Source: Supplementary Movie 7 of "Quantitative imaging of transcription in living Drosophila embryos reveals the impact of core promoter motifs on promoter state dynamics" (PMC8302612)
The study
The authors put different 100 bp core promoters behind the same snail enhancer (snaE), drive an MS2-tagged yellow reporter from them in early Drosophila embryos, and film nascent transcription to ask how promoter motifs and polymerase pausing affect bursting.

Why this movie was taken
It is the control for a maternal knockdown of the pausing factor NELF-A. The embryo carries the snaE<kr<24xMS2-yellow reporter (kruppel core promoter) with nos:GAL4 driving RNAi against white, a control target. Red is His2Av-RFP, marking nuclei/chromatin; green is MCP-GFP, which binds MS2 loops in new RNA, so bright green spots in nuclei are transcription sites. Single panel, ventral side of the embryo, centred on the presumptive ventral midline, covering nuclear cycle 14 and beginning at mitosis. Confocal (Airyscan) z-stacks of 30 planes, 0.5 µm apart. The printed clock, read as h:min:s, runs from 00:00:00 to 00:55:37 (about 9 s per distinct frame; the Methods give 3.86 s per stack). No scale bar.

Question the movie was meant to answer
When, where and in which nuclei is the reporter transcribed in a control RNAi embryo, and how does the signal change over time?

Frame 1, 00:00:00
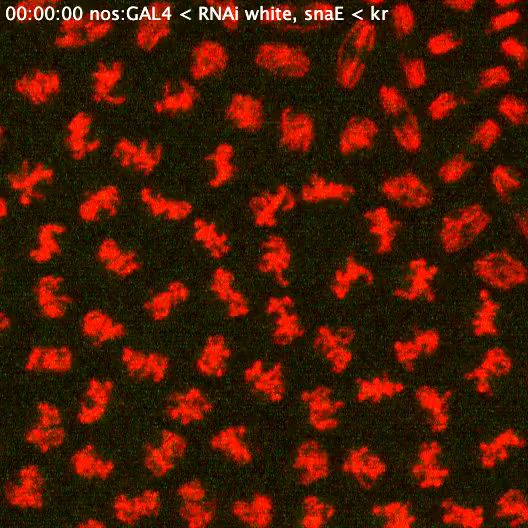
This is a syncytial Drosophila embryo, whose nuclei share one cytoplasm just beneath the surface and divide almost in step. In ventral nuclei, the activators Dorsal and Twist are known to act on the snail enhancer, which here drives the kruppel core promoter and the MS2-yellow reporter. As polymerases copy the gene, MCP-GFP binds the MS2 loops in the nascent RNA, so an active locus should appear as a bright spot whose intensity roughly tracks the number of engaged transcripts. Because the RNAi targets white, NELF-A and promoter-proximal pausing should be intact, making this the baseline for the knockdown.

The embryo is now in the mitosis that leads into cycle 14. His2Av-RFP shows most chromosomes condensed into irregular clumps and plates with projecting arms, consistent with prometaphase to metaphase. Toward one corner, chromatids are separating in spindle-shaped anaphase figures, and beyond them lie small, compact sets that are probably late anaphase or telophase daughters. This gradient of stages suggests a mitotic wave sweeping across the field from that corner. No MCP-GFP spots stand out above the faint background, as expected when condensed chromosomes are transcriptionally silent: mitosis aborts elongation and clears nascent RNA, so each daughter locus must start afresh.

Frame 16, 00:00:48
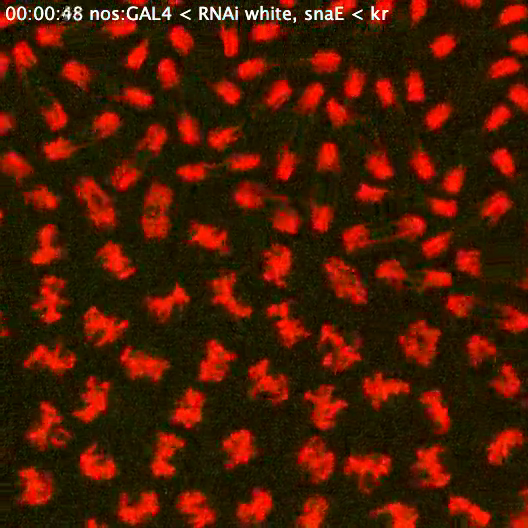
The embryo's nuclei are entering anaphase one after another, confirming the mitotic wave suspected earlier. At the start only one corner had separated its chromatids. Now the front has crossed roughly half the field, leaving compact daughter chromatin sets behind it, while nuclei farthest from that corner still hold condensed, unsegregated chromosomes. Each nucleus commits abruptly: one plate near the front loosened and split into two sets within about 24 s. This is probably local APC/C activation triggering cyclin B destruction and separase cleavage of cohesin; in other work, Cdk1 activity waves set such timing across the shared cytoplasm.

Sister sets move apart within the plane of the surface, keeping both daughters in the cortical layer. Thin His2Av-RFP strands trail between some pairs, probably long chromosome arms still clearing the spindle midzone. No MCP-GFP spots appear, even in the earliest-dividing daughters, whose chromatin remains compact, so the reporter has not detectably restarted.

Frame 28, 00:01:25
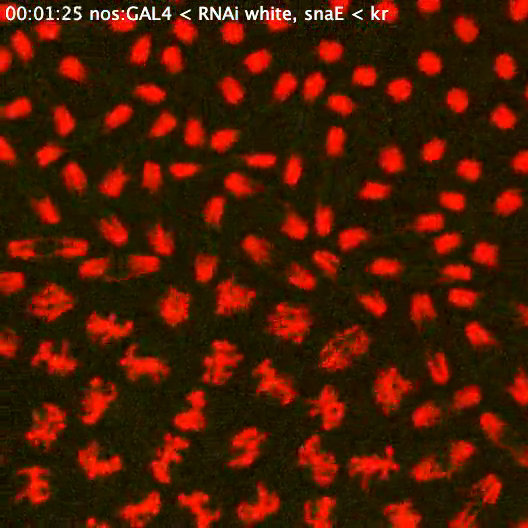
The anaphase wave keeps spreading from nucleus to nucleus, so commitment to division is still being passed through the shared cytoplasm. The front has advanced a row or two in 37 s, while the farthest nuclei still hold arm-studded metaphase chromosomes, presumably with cohesin intact. Just ahead of the front, irregular clumps first broaden into rounded rosettes, then pull into two sets about 12 s later. That brief loosening probably marks sister chromatids starting to part, so the row of rosettes now visible should divide next.

In two fresh anaphases, chromatin strands run along the outer edges and leave the centre between the sets dark, as if long arms were trailing around the spindle midzone. Older daughters have drawn in such strands, supporting the earlier reading that these were late-clearing arms. The oldest daughters are now smoother and rounder, consistent with telophase, but remain compact. None shows an MCP-GFP spot, so reporter transcription has not detectably resumed.

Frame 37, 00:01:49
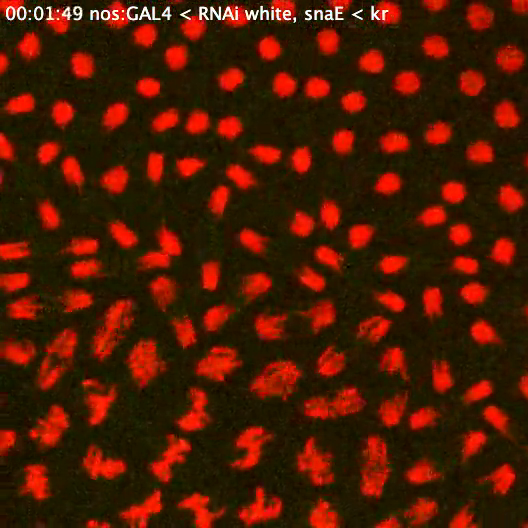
The oldest daughter nuclei are now starting to leave mitosis while others have yet to enter anaphase. Farthest behind the wave front, a few chromatin sets have swollen since the last note, and their His2Av-RFP has become dimmer and mottled. This suggests that the chromosomes are decondensing, probably as Cdk1 substrates are dephosphorylated and new nuclear envelopes form and begin importing proteins, although no envelope is labelled here. Younger daughters nearer the front are still shortening into smooth, compact bodies.

The rosettes flagged earlier have all split, supporting the view that this loosening marks the start of sister separation. One elongated within about 6 s and formed two sets by 12 s, with a thin strand still linking them. The next row has since loosened or begun to split, while the farthest nuclei remain in metaphase.

No MCP-GFP spot appears even in the decondensing daughters, so chromatin opening has begun before any detectable reporter transcription.

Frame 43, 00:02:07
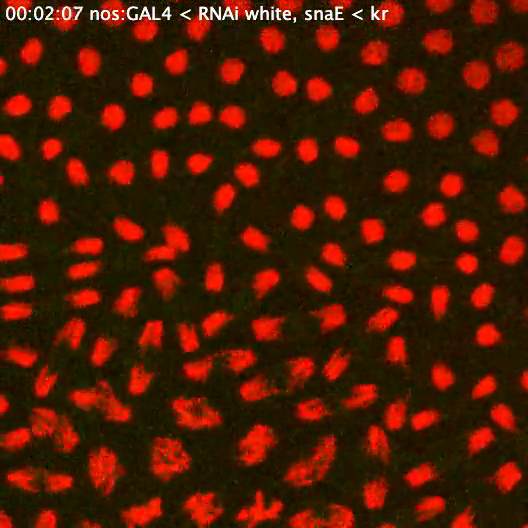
The anaphase wave has almost crossed the field, leaving only the last nuclei at the far edge with compact, arm-studded metaphase chromosomes. Several nuclei that were still condensed 18 s ago have loosened, and some have begun to split. One metaphase clump drew in its projecting arm, became a rounded mass, stretched and was separating into two sets by the end.

The sister sets that parted just before these are V-shaped, with their open sides facing each other. This is what spindle forces would produce by pulling centromeres poleward while the arms lag behind, and it supports the earlier reading that the chromatin flanking the dark midzone is trailing arms.

A second wave of mitotic exit follows behind. More of the oldest daughters are now large, round and dimmer for His2Av-RFP as their chromatin decondenses, while slightly younger neighbours remain compact. Decondensation therefore follows the order of division, probably because each region inactivates Cdk1 in turn. No MCP-GFP spot stands out in any daughter, so detectable reporter transcription still lags chromatin opening.

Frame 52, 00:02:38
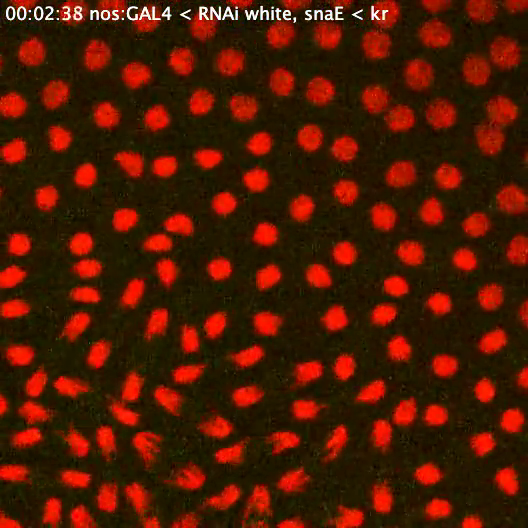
Anaphase has now reached the last nuclei in view: no intact metaphase chromosomes remain, so the wave took just over two and a half minutes to cross this patch. The final arm-studded clump held its shape for about 6 s more, then loosened and split.

One of these late divisions shows how sisters part. Its rosette opened within 6 s into a hollow ring, dense at both ends, then broke at the sides into two facing crescents whose strands were drawn in as the sets moved apart. Kinetochores are probably pulling centromeres poleward while the longest arms skirt the spindle midzone and separate last, as suspected earlier. No strand visibly persists as a bridge, so segregation looks complete.

Mitotic exit is following the same path: several more rows of older daughters have rounded, swollen and dimmed for His2Av-RFP as chromatin decondenses. Even the most open nuclei show no MCP-GFP spot, so detectable reporter transcription has yet to resume.

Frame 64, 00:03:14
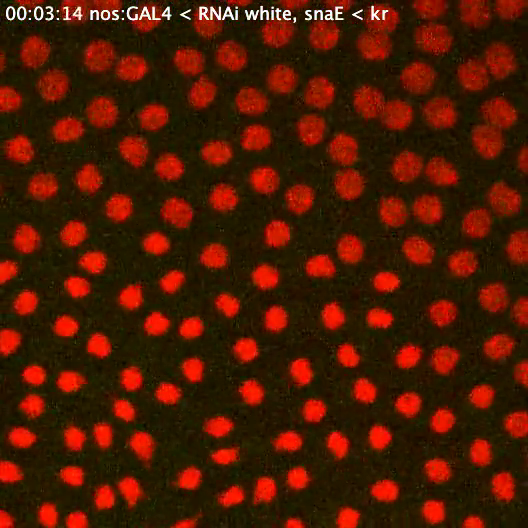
The whole patch has now moved from separating chromosomes to rebuilding interphase nuclei. In the last-dividing nuclei, trailing chromosome arms were drawn into the main chromatin sets within about 24 s, and nearly all are now short, smooth bodies, with only a few still tapered at the far edge. Anaphase spindle forces probably bring in the arms, while the chromatin's own late compaction shortens the sets.

Behind them, decondensation has advanced several rows to roughly mid-field. Individual daughters that were compact and bright at the start have swollen, dimmed and become mottled over these 36 s. Bleaching is an unlikely cause, because younger neighbours stay bright; the same His2Av-RFP is more likely spread through a growing volume as nuclei import protein. Each nucleus thus compacts before it opens, in the order it divided.

No MCP-GFP spot stands out, even in the oldest, largest nuclei, so visible chromatin opening is not yet accompanied by detectable reporter transcription.

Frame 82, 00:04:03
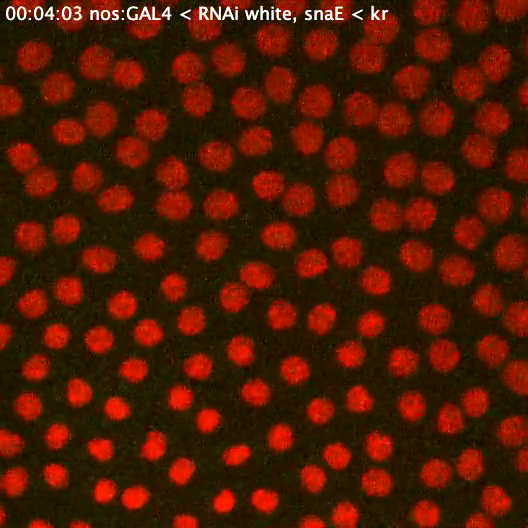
The embryo's second wave, nuclear reformation, has now nearly crossed the patch. Mid-field daughters that were compact and bright for His2Av-RFP have become larger, dimmer and mottled, and only the last-dividing rows remain small and dense. Over these 49 s the oldest nuclei have widened by less than a tenth, the youngest by more than a fifth, so swelling is fast at first and then slows, probably as the first burst of decondensation and nuclear import tapers off.

Nuclei are also repositioning, and the main movement is sisters coming back together. In eight pairs that can be followed from one metaphase plate, the distance between sisters falls by about a third while they decondense, and some now nearly touch. The anaphase spindle that pushed them apart is probably weakening, although no spindle is labelled. Nuclei are known to reorganize their positions after anaphase in other fly embryos (PMC3813724).

No MCP-GFP spot rises above the background, even in nuclei open for about two minutes. Reporter transcription therefore still lags behind chromatin opening, and this delay persists in the control RNAi embryo.

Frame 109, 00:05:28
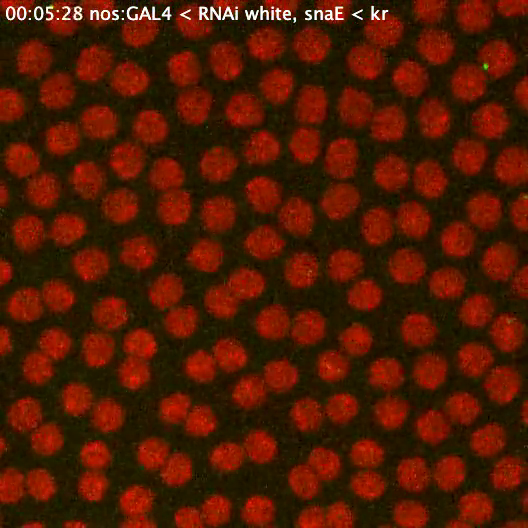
The reporter is restarting: the first clear MCP-GFP spot has appeared among the oldest daughters, in the region that divided first. It is a faint point at about 04:33, persists, and is distinctly brighter by 05:28. This growth suggests that successive polymerases are loading onto one locus and accumulating MS2 RNA, rather than a stray speck. It lies at the border of two close nuclei, so its owner is uncertain, though it seems to belong to the upper one. A weaker persistent signal marks another old nucleus at the field edge; faint specks elsewhere are not yet convincing.

Detectable transcription thus follows visible chromatin opening here by nearly three minutes. Most equally open neighbours remain silent, so decondensation alone is not sufficient; enhancer activation and promoter firing probably vary between nuclei.

Meanwhile, the last-dividing nuclei have swollen and dimmed for His2Av-RFP. Many have drawn into close pairs, and these are sisters: in every pair that can be traced to a shared plate, each nucleus now has its own sister as its nearest neighbour, at little more than half their distance at 03:14.

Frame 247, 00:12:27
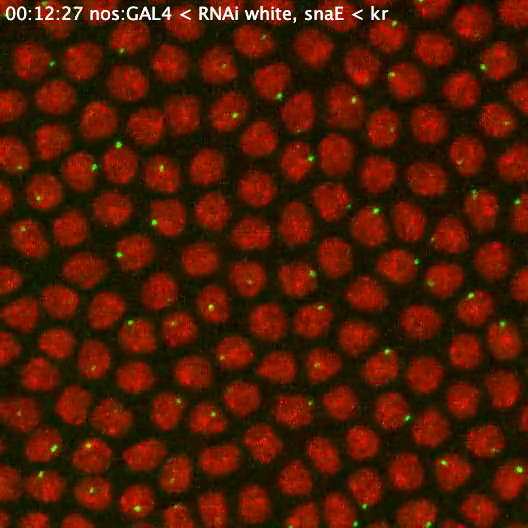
The reporter is now restarting across the whole patch, nucleus by nucleus. From one clear MCP-GFP spot at 05:28, a handful appear by 06:41, many more from about 08:55, and about half of the nuclei are active by 12:27. The earliest spots lie mainly where nuclei divided first, but later ones arise in every region, and silent nuclei sit beside active ones of similar age; by now the oldest and youngest thirds of the patch are almost equally active. Mitotic timing therefore gives at most a brief head start; variable promoter-opening and polymerase-release steps probably set each onset, even with pausing intact.

Sister nuclei show this best, because they share an age and a mother. In one sister pair, one nucleus lights up by 08:55 and its partner only by 11:20. In five of seven traced sister pairs only one nucleus is active by 12:27. Several spots brighten as polymerases presumably fill the gene. No nucleus clearly shows two separate spots, consistent with one reporter allele.

Sisters have also moved apart into more even spacing, so their rebound was transient; cytoskeletal repulsion is a likely cause. This separation confirms that the first spot belongs to the upper nucleus.

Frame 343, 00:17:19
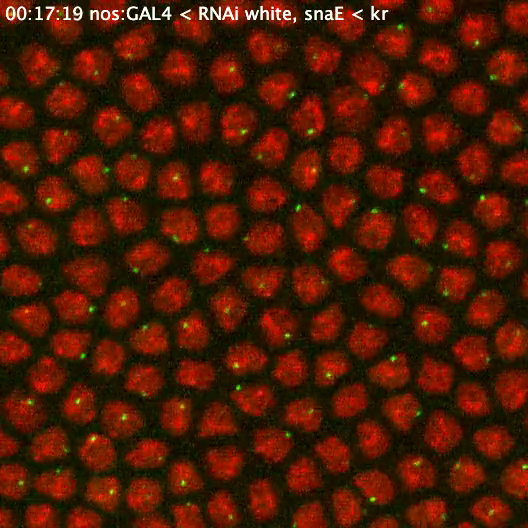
The embryo keeps recruiting nuclei into reporter transcription, but activity remains patchy and no longer rises everywhere. MCP-GFP spots now mark most nuclei, about two-thirds, up from about half. An elongated nucleus near mid-field, silent at 12:27, shows a faint spot by about 13:16 and a strong one by 17:19; two other silent nuclei light up only around 15:42 to 16:31. Some neighbours still show none, so onsets are spread over more than ten minutes even with pausing intact.

Loci that started earlier mostly hold their spots, but several wane while latecomers brighten. Dimming confined to some loci argues against bleaching alone; polymerase initiation or release has probably slowed there. Because engaged polymerases take minutes to clear the gene, short pauses would dim a spot without extinguishing it.

Nuclei have also changed from rounded to more angular, with patchier His2Av-RFP. Chromatin is probably reorganizing into denser domains, as heterochromatin is known to do in cycle 14, while the cytoskeleton reshapes nuclei.

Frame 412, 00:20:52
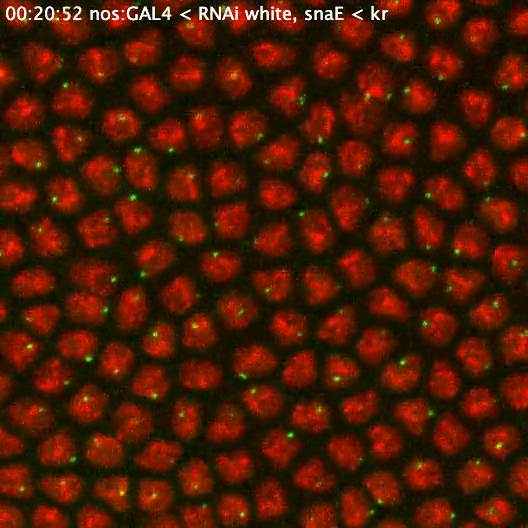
The reporter is approaching a patch-wide steady state, in which individual loci still rise and fall while late recruits join. Most nuclei carry an MCP-GFP spot, only modestly more than at 17:19. One mid-field nucleus with a barely visible spot at 17:19 has a clearly brighter one by about 19:03 and still holds it, and two nuclei near the earliest-dividing region strengthen similarly. Meanwhile, a strong spot in another mid-field nucleus fades over about three minutes, and one central nucleus shows none throughout.

Neighbours therefore change in opposite directions, which supports locus-by-locus differences in initiation or pause release. Because transcripts already in progress keep feeding the signal, few loci switch off completely, even if their promoters are bursting.

His2Av-RFP is gathering into brighter patches, often one dominant patch per nucleus, consistent with heterochromatin coalescing. Many spots stay at or beyond the edge of the dense chromatin, so the active locus probably occupies a more open, peripheral zone, although projection could exaggerate the offset.

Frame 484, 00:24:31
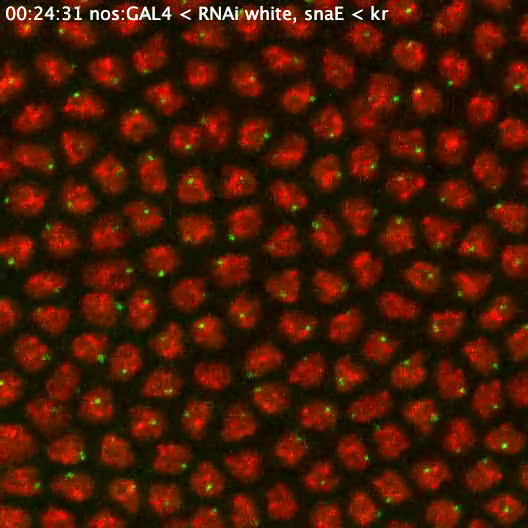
The reporter is nearing its plateau across the patch, still gaining slightly while loci individually keep fluctuating. MCP-GFP spots now mark well over four-fifths of nuclei, up from rather more than three-quarters at 20:52, and their summed signal has risen by about a tenth. A few nuclei, including one elongated nucleus toward the earlier-noted central region, remain without a convincing one.

Single loci show the turnover. One spot beside a mid-field nucleus weakens by about 22:41, then is strong again by 23:18. In another nucleus, the spot shifts from over the chromatin to its margin, peaks around 22:41 to 23:18, and fades by 24:31. Two nearby spots stay bright throughout. Recovery fits a fresh group of polymerases entering a gene that never fully emptied, supporting the earlier view that pauses dim rather than extinguish spots; locus movement may add some flicker.

Many nuclei have also become slightly narrower in surface view, with wider gaps between them. They are probably elongating inward as cellularization proceeds, as known for cycle 14, although depth is not visible here.

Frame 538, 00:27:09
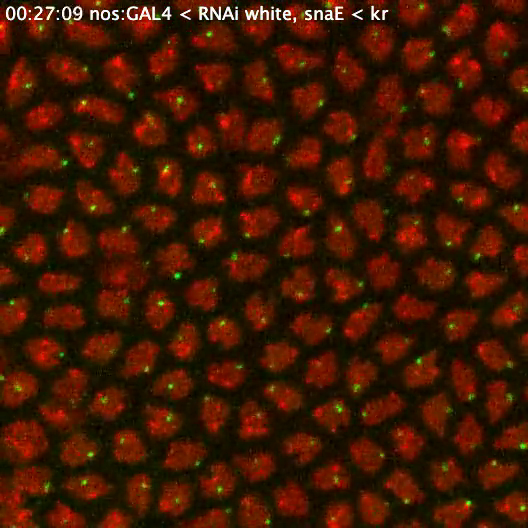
The embryo is holding its reporter output roughly steady by trading gains at some loci against losses at others. Most nuclei still carry an MCP-GFP spot, with no clear net rise since 24:31. In one mid-field nucleus with little signal at first, a spot appears at the chromatin edge by 25:20 and persists. A neighbour's spot, initially diffuse, is compact and bright by 25:50, while the spot of another nearby nucleus weakens over the whole interval. These changes take about one to two minutes, compatible with groups of polymerases entering and leaving the gene.

One persistent spot now sits clearly beyond its nucleus's His2Av-RFP signal. The locus is probably still inside the nucleus, in chromatin-poor nucleoplasm that the histone label does not outline.

Nuclei have become more angular, probably as the cytoskeleton continues reshaping them, but they drift together and largely keep their neighbours. No directed convergence toward the midline is evident, so there is no sign of ventral furrow formation here yet.

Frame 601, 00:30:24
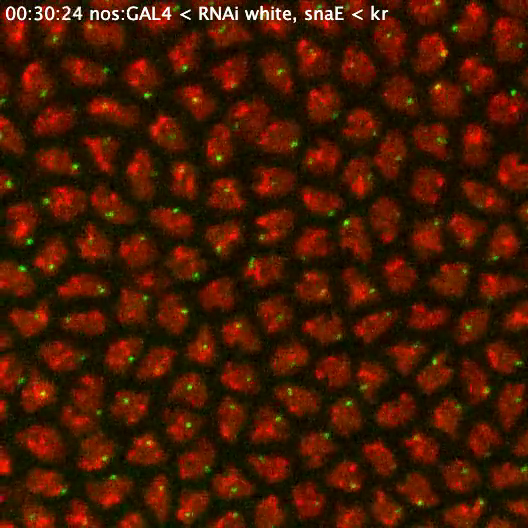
The embryo's reporter output stays roughly level because some loci switch on as others decline, and this turnover now includes nuclei that looked silent three minutes ago. Two neighbouring elongated nuclei lacked a convincing MCP-GFP spot at 27:09. One gains a spot at its tip by 27:45, holds it through about 29:23, then weakens. The other stays dark until about 29:53 and has a clear spot by 30:24. In a rounder neighbour, a diffuse signal gathers at the chromatin edge and is strong from 28:46, while the adjacent nucleus loses most of its spot by 30:24. Such independent timing under shared conditions points to promoter-level control, probably polymerase groups being released at different moments.

Nearby, one nucleus with unusually faint His2Av-RFP shrinks to a small patch between its neighbours. It is probably being crowded inward, out of the surface layer, although its fate below is not visible. The other nuclei drift together and keep their neighbours, with no furrow forming.

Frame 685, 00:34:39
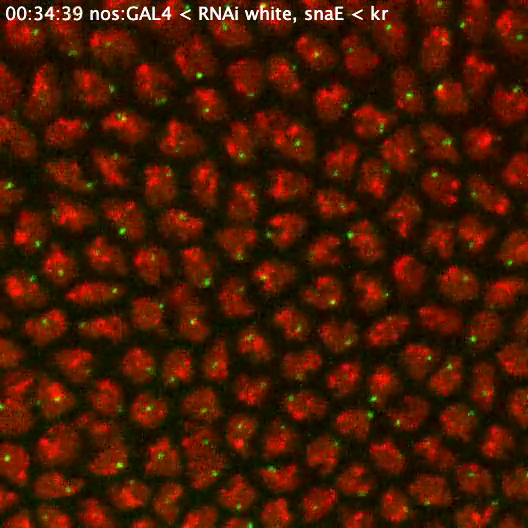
The embryo keeps its reporter near a steady level, with about three-quarters or more of nuclei still carrying an MCP-GFP spot and neighbouring loci changing independently. Where two nuclei partly overlap, a single weak spot is joined by a second point by about 31:43; one of the two becomes bright by 32:31, both are distinct again around 33:14, and they fade by 34:39. That rise and fall over a few minutes fits a group of polymerases entering and clearing the gene. The doublet could be replicated sister loci or one locus from each nucleus; the overlap prevents a choice. Nearby, one nucleus loses its edge spot after 31:06, while an elongated nucleus keeps one at its tip throughout.

Crowding is increasing locally. The lower nucleus of that pair shrinks to a thin patch, and two others now overlap, probably because nuclei are settling at different depths. The faint nucleus noted earlier persists as a small patch, so it has not left the imaged layer. The sheet drifts slightly, without a furrow.

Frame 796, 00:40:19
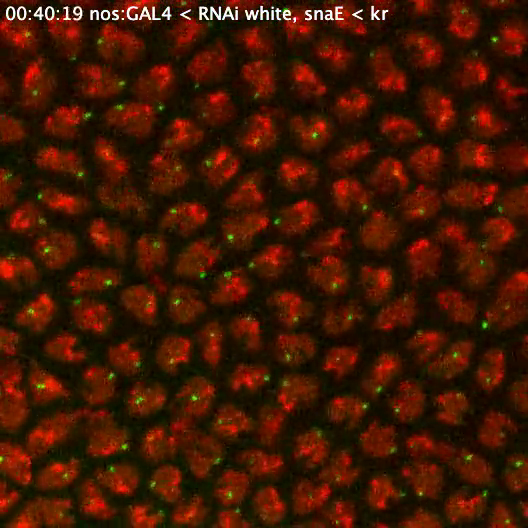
The embryo is starting to move cells together, before any furrow is visible, and its reporter output is falling mainly in one sector. Until now the sheet only drifted as one. From about 37 minutes most nuclei begin shifting toward the sector that divided first, and from about 38 minutes nuclei beyond that sector move the opposite way to meet them, so the two sides close by somewhat under one nuclear spacing. This is probably early contraction of the ventral tissue. Within the sector a roundish nucleus stretches by 37:29 and stays elongated, while a nearby one narrows and dims for His2Av-RFP, probably being squeezed out of the main layer.

Reporter losses now outpace gains there. Clear MCP-GFP spots in that sector fall by about two-fifths, while the opposite half of the patch barely changes; overall, the active fraction drops from about three-quarters to under two-thirds. Two neighbouring nuclei with clear spots at 34:39 dim over one to three minutes and still lack convincing ones at 40:19, which fits polymerases running off after initiation or pause release falls. Nearer the centre, one nucleus gains a bright spot and another's faint spot strengthens. Uniform bleaching is therefore unlikely, though locus depth could contribute to the regional drop.

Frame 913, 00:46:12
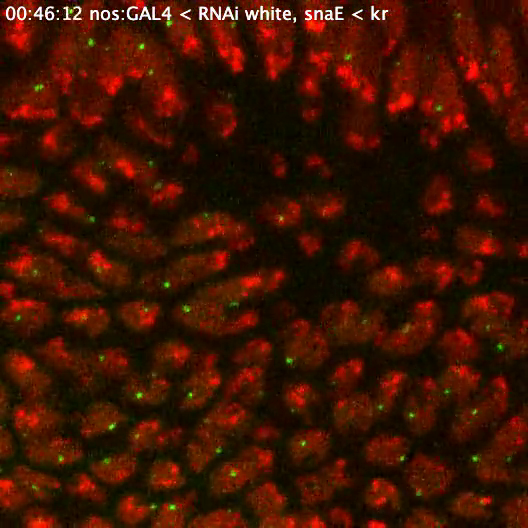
The embryo has begun gastrulation. Cells near the ventral midline are probably constricting their apices by actomyosin contraction, the program that Twist and Snail are known to drive, and folding into the ventral furrow; the convergence that began before 40:19 was its first sign. From about 42:15 nuclei between the converging sides shrink to small His2Av-RFP remnants. Many then vanish, leaving a widening nucleus-poor zone by 46:12, probably because they move inward beyond the imaged depth.

Flanking nuclei lengthen in view, with their brightest chromatin facing this zone. Heterochromatin is known to lie apically in these nuclei (PMC8116211), so the cells are probably tilting their apices toward the furrow and showing their sides. This coordinated reorientation argues against simple focal drift.

Reporter output drops sharply as folding begins: clear MCP-GFP spots fall by more than a third. Lost spots inside the zone cannot be read as promoter shutdown, because their nuclei have sunk. But even among nuclei well away from it, the active fraction falls from nearly three-quarters to just over half, while the diffuse MCP-GFP signal dims by less than a tenth. Initiation has therefore probably weakened there too, although depth may contribute, and about half of these loci remain active.

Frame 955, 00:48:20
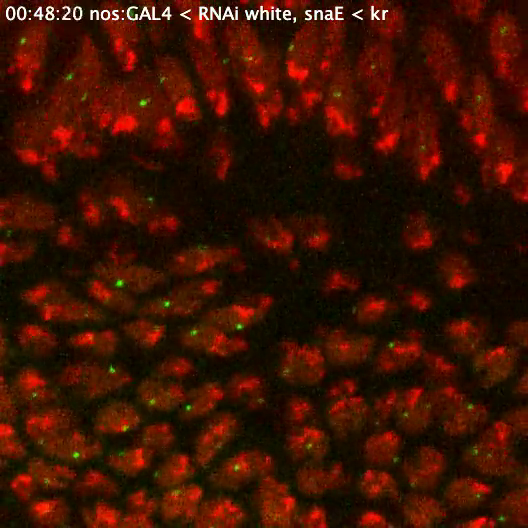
The ventral furrow is probably deepening and drawing in more of its flanks. The nucleus-poor zone now extends across the field as a more continuous band: a curved nucleus that still bridged it shrinks to a thin His2Av-RFP sliver, and several nuclei on the opposite margin narrow to remnants. These cells are probably sinking as their apices constrict.

The flank of elongated nuclei advances steadily toward the band, keeping bright chromatin at its leading tips, which supports the apical-tilt reading. Across the band, nuclei shift the same way while those farther off barely move, so tissue there is being compressed. Folding therefore looks lopsided in this view, perhaps because the embryo is slightly rotated.

Transcription continues beside the fold. One elongated nucleus without a convincing MCP-GFP spot at 46:12 gains one by about 46:55, and it is bright from 47:13 onward, suggesting renewed polymerase release during deformation. Several spots on the less-folded side weaken, though depth may contribute. In advancing nuclei, spots often lie behind the dense apical chromatin.

